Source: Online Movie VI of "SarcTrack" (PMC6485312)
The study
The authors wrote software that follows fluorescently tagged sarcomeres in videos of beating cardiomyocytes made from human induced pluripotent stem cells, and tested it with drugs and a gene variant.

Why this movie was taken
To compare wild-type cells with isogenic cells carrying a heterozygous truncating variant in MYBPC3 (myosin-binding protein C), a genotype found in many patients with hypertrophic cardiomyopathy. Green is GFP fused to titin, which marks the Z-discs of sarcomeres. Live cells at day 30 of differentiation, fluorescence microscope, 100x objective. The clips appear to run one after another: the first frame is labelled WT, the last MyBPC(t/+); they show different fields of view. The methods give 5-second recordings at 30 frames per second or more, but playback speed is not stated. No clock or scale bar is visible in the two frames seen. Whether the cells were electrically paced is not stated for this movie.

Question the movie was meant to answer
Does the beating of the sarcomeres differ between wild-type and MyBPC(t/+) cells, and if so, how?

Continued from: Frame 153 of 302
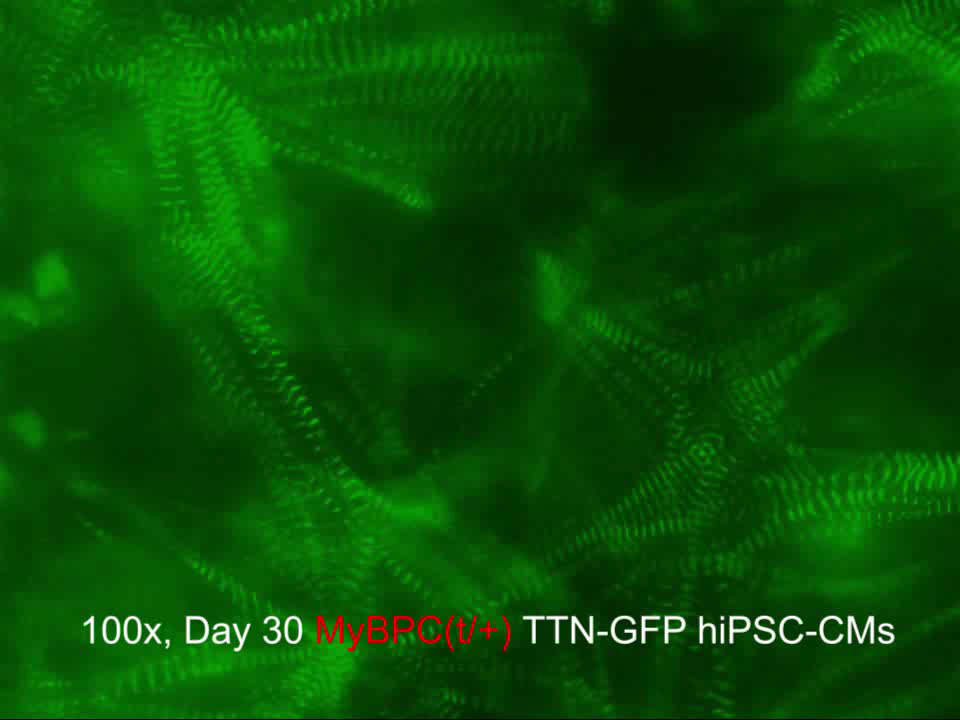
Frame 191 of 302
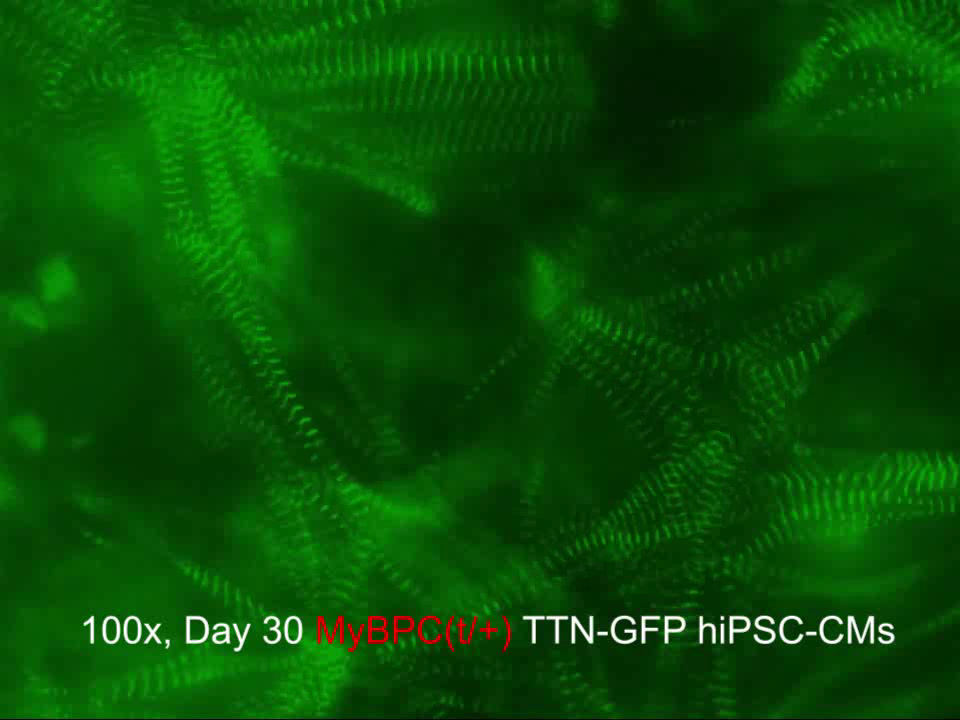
The MyBPC(t/+) cells beat visibly, and the radiating cell shortens as a unit. It lengthens from a shortened state at frame 153, with its arms fully out by about 162 and still from then to 168. Contraction starts at about 169 to 170; by 177 the span between opposite arms has fallen by a tenth, and the distance between its two upper tips by about a sixth, while the hub's Z-discs close into rings. The cell stays compact to about 184 and is nearly extended again by 191. In the wide parallel myofibrils Z-disc spacing falls by about 10% and recovers in the same beat.

Shortening presumably follows calcium-triggered myosin attachment, and lengthening the recoil of titin and anchored ends. Average shortening is clearly larger than the 5% or so of the wild-type cell. Yet these sarcomeres are at least half shortened for only about 0.35 s at 30 frames per second, against 0.8 s in the wild type. Extra myosin heads could explain a larger amplitude, but anchorage, geometry and beat rate may differ too.

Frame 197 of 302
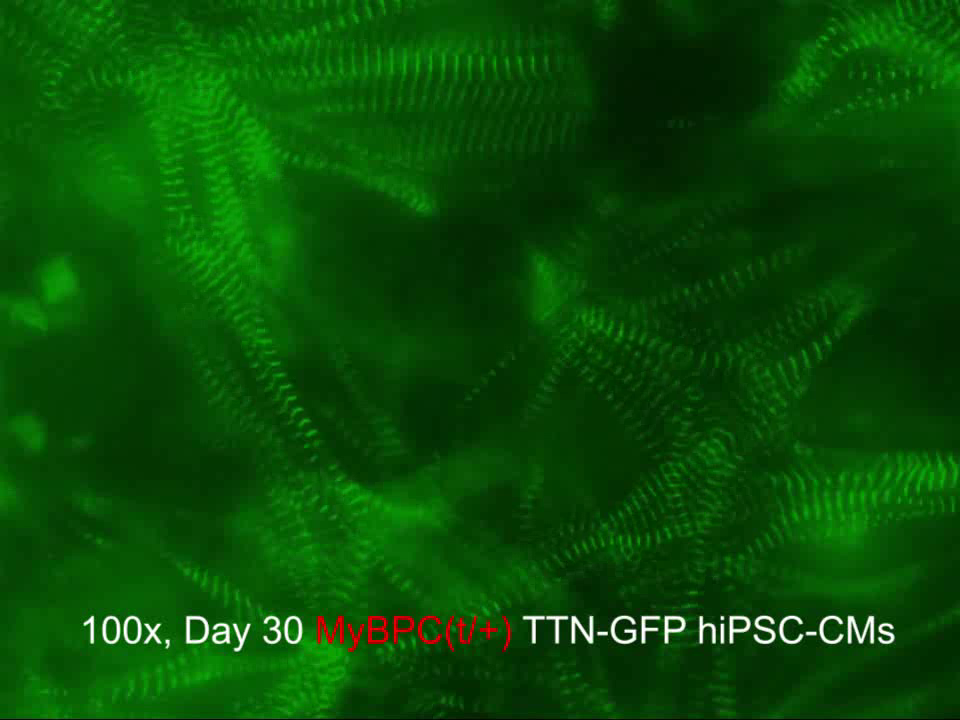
The MyBPC(t/+) cells stay in the lengthened phase of the beat, with no new contraction. The radiating cell's arms reach their full span, and the wide parallel myofibrils and the long curving bundle hold their Z-disc spacing. The hub's stripes rearrange slightly, its rings opening further into arcs. This fits the slow last part of relaxation, as the remaining myosin heads detach and titin and the anchored ends take up the lengthening, followed by rest.

The lengthened state lasts about 0.2 s or more at 30 frames per second, and the span returns to the same value as before the previous contraction, so these sarcomeres are not held short despite probably reduced myosin-binding protein C. Whether every head has detached cannot be seen. The pause is much shorter than the wild-type cell's rest of about a second.

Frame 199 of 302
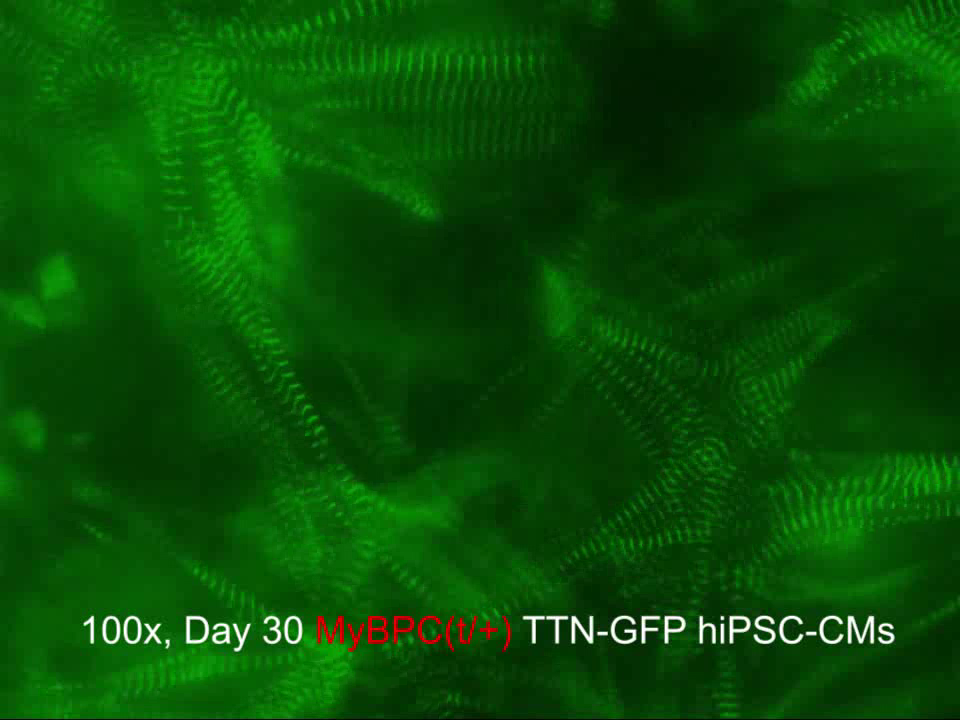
The MyBPC(t/+) cells contract here, ending the lengthened phase. The radiating cell draws its arms toward the hub, whose Z-discs close into rings again, and its span falls by about 9%. The wide parallel myofibrils, probably in another cell, and the long curving bundle shorten over the same two frames. Near-simultaneous shortening suggests a shared trigger, such as action potentials spreading through gap junctions, or pacing. The arms' thinnest fibrils fade as they shorten, perhaps because the thickening cell lifts them out of focus.

Most of this appears within about 0.07 s at 30 frames per second, but repeated video frames surround the jump, so the true speed is uncertain; rapid shortening is expected when calcium uncovers actin sites and myosin heads attach quickly. The previous contraction began at about frame 169 to 170, so the beat interval is about 30 frames, roughly 1 s. That is less than half the wild-type interval of 69 frames. Rate therefore differs between these fields, which matters because rate itself alters contraction and relaxation in such cells.

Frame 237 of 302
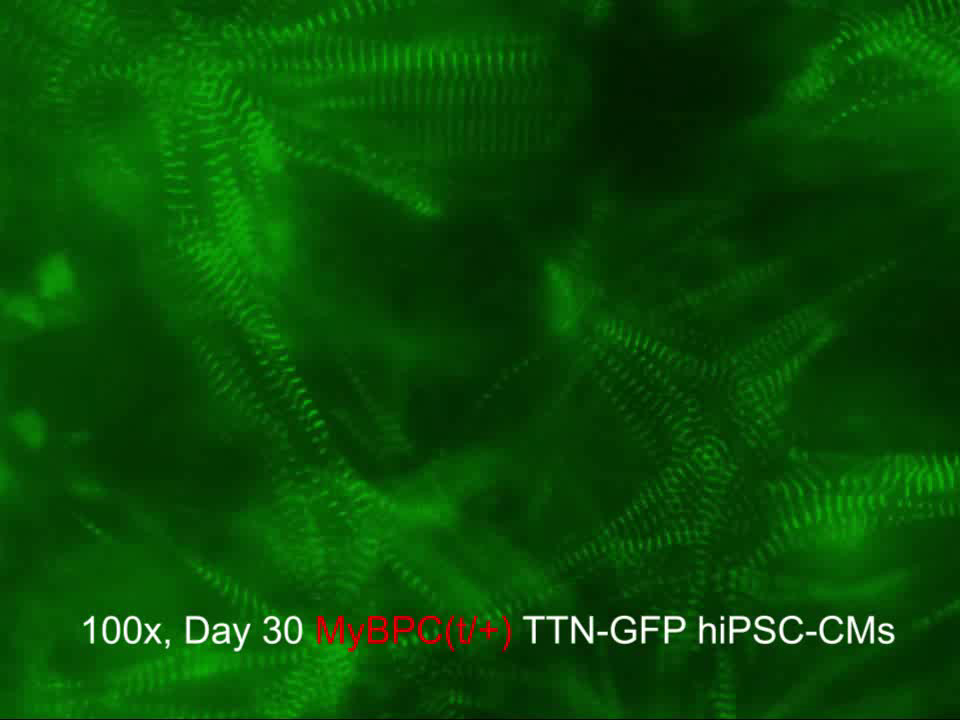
The MyBPC(t/+) cells complete this contraction, relax and begin another, repeating the cycle. The radiating cell stays compact, with closed Z-disc rings at its hub, to about frame 213. Its arms reach outward by 219 and are fully out by 225, and the rings open into arcs only after the arms have mostly extended. Contraction begins again at about 230 to 231, and by 237 the span is a tenth shorter. The long curving bundle moves too, shifting by about a sarcomere, less than the arm tips, perhaps because its ends are more firmly held.

Sarcomeres are at least half shortened for about 12 frames, roughly 0.4 s at 30 frames per second, about half the wild-type duration, and their Z-discs separate again within about 0.2 s, compared with 0.3 s in the wild type. So nothing here shows slowed recoil, which reduced myosin-binding protein C might have caused by keeping heads engaged. A faster rhythm alone could shorten the contraction. The interval from the last onset is about 32 frames.

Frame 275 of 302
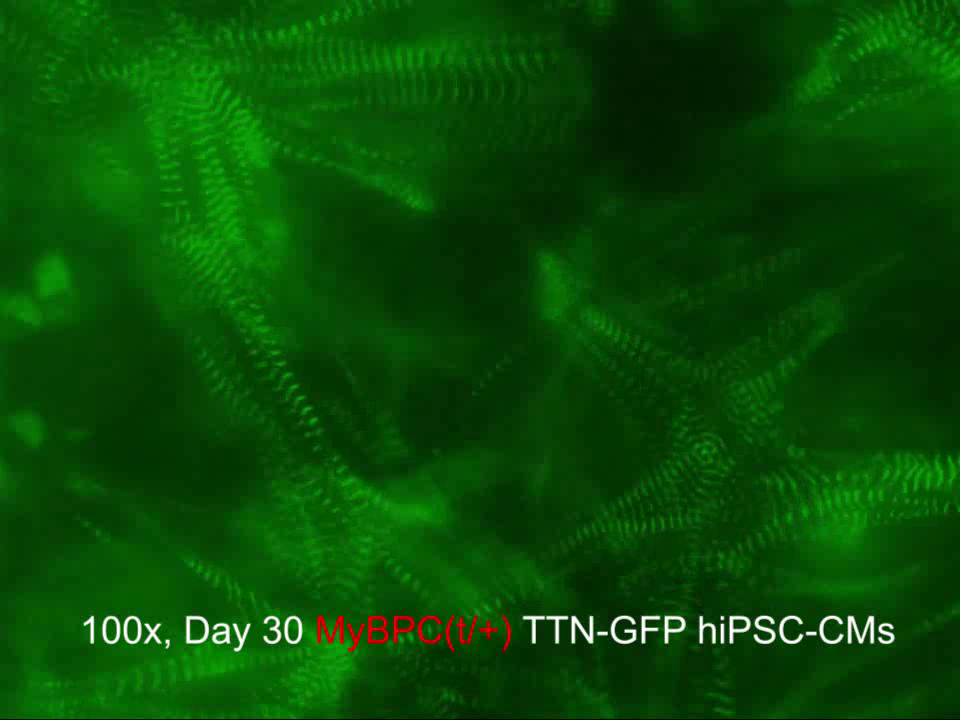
The MyBPC(t/+) cells complete another beat and begin relaxing again. From the compact state, the radiating cell's arms start to lengthen by frame 243, reach outward through 250 to 258, draw in from about 261, are most compact near 270, and are starting to extend again at 275, while the hub's rings remain fairly closed. The wide parallel myofibrils follow, and the bend in the long curving bundle shifts by about one sarcomere in step, so that bundle is taking part, or being pulled, despite its firmer ends.

Contractions have now begun near frames 169, 199, 231 and 261, about 30 to 31 frames apart, close to one per second at 30 frames per second. Such regularity fits either pacing or a stable spontaneous rhythm. Sarcomeres are at least half shortened for about 0.3 s in each of these two beats before lengthening as calcium presumably falls and myosin heads detach, so the variant does not prevent rapid, repeated relaxation at this rate. Whether it would slow relaxation at a rate matched to the wild type cannot be seen.

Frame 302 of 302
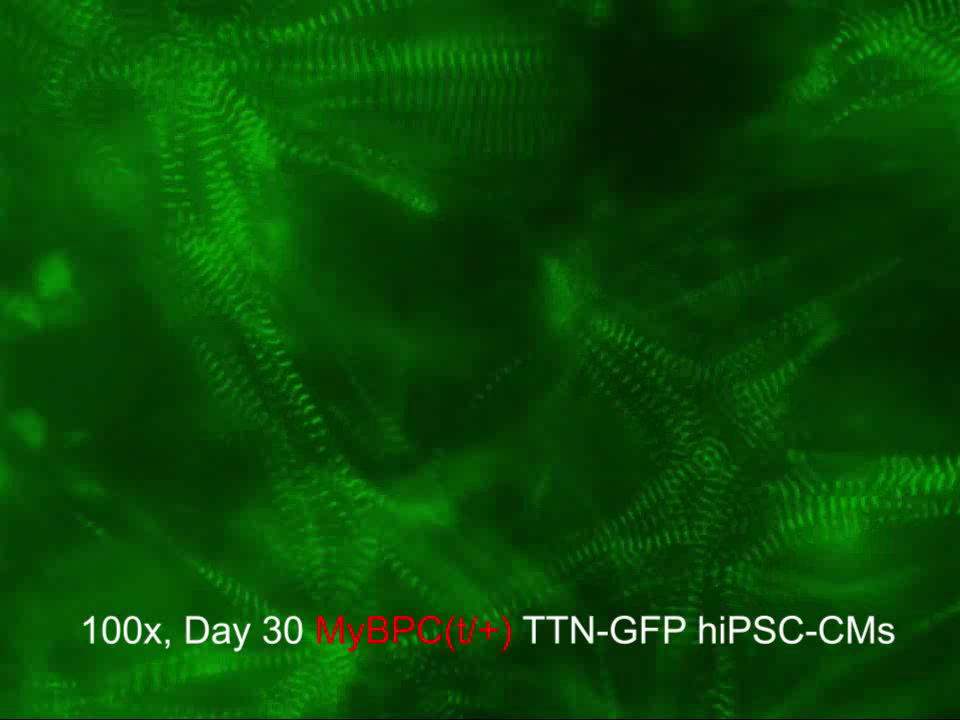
The MyBPC(t/+) cells finish relaxing and then contract again. The radiating cell's arms are nearly out by frame 279 and fully out from about 285 to 289, the hub's rings opening last. Contraction begins at about 291, and by 297 to 302 the arms are drawn in and the hub has closed. The wide parallel myofibrils shorten in the same beat, probably as calcium exposes actin sites to myosin.

Onsets since frame 169 average about 30 frames, so the rhythm has held for four intervals. The cell rests at full span for about 0.2 s at 30 frames per second between beats, a true diastolic pause despite probably reduced myosin-binding protein C.

In these fields the mutant cells beat more than twice as often as the wild-type cell, shorten more on average (about 9% against 5%) and stay contracted for about half as long. Larger shortening fits loss of restraint on myosin heads, but shorter contractions are not what slowed detachment would give. One field each, with differing rate, geometry and focus, cannot attribute any of this to genotype.

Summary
Each myofibril is a chain of sarcomeres. Calcium lets myosin pull on actin, drawing titin-GFP-marked Z-discs together; as calcium falls, myosin detaches and elastic recoil lengthens the chain. Calcium and force were not imaged. Times assume 30 frames per second; repeated video frames blur them by a frame or two.

The wild-type cell, whose bundles pull along several axes, opens the movie relaxing from a beat (frames 1 to about 13). It then rests until 42, contracts from 43, is shortest at 53–63 and has relaxed by about 80. After a second rest it contracts from 112, is shortest at 121–130 and is at rest again by about 146. The onsets are 69 frames (2.3 s) apart. At peak, mean Z-disc spacing is about 5% below rest, up to about 10% in some bundles, and bundles move inward by up to a sarcomere while outer anchorages barely move.

From frame 153, MyBPC(t/+) cells in another field contract from about 169, 199, 231, 261 and 291, every 30 frames or so (1 s). Mean Z-disc spacing falls by about 9%, and the radiating cell's span by a tenth. Its arms are fully out again between beats, for example at 197, 225–229, 258 and 285–289.

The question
Partly. In these fields the mutant cells beat more than twice as often, shorten more on average and stay contracted for less time: sarcomeres are at least half shortened for about 0.3–0.4 s, against 0.8 s in the wild type. That is roughly the same third of each cycle. Their Z-discs separate again within about 0.2 s, against 0.3 s, and both genotypes pause fully relaxed, so slowed relaxation is not seen.

Greater shortening fits reduced myosin-binding protein C leaving more myosin heads available; patients' hearts with MYBPC3 mutations have fewer super-relaxed heads (PMC5489194). Stem-cell models disagree on the outcome: microtissues showed hypercontractility with prolonged relaxation (PMC6335568), single cells lower force (PMC4644234). The movie cannot attribute its differences to genotype. It has one field each, with different cell density, geometry, focus and rate, and rate alone can change contraction and relaxation in these cells (PMC7511828). Pacing is not stated; the wild-type interval resembles the 71 frames of a clip of other TTN-GFP cells from this study labelled unpaced.

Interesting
1. Z-discs at the mutant hub form near-concentric rings that close with each contraction and open late in relaxation, after the arms have mostly extended (frames 218, 224 and 197). Converging myofibrils may meet there and tilt out of plane. The cycling is clear, its cause uncertain. Fast volumetric imaging, with actin and alpha-actinin staining afterwards, would test this.

2. The wild-type bundle by the free edge moves slightly outward at the start of contraction and again at the end of relaxation (frames 43–44, 72–74, 113–114), while other bundles move inward or are still drawn in. Weaker or later-activated sarcomeres may be stretched by stronger ones. Confidence is moderate for the movement, low for the cause. Tracking individual sarcomeres with calcium imaging, in free and micropatterned cells of both genotypes, would test it.

3. Mutant bundles in what are probably separate cells shorten within the same two frames (197–199), and the long curving bundle shifts by about a sarcomere with them. This suggests a shared electrical trigger with differing mechanical loads. Confidence is moderate for synchrony, low for cause. Pacing records, calcium imaging with gap-junction block, and traction-force microscopy, at matched rates in both genotypes, could separate these.

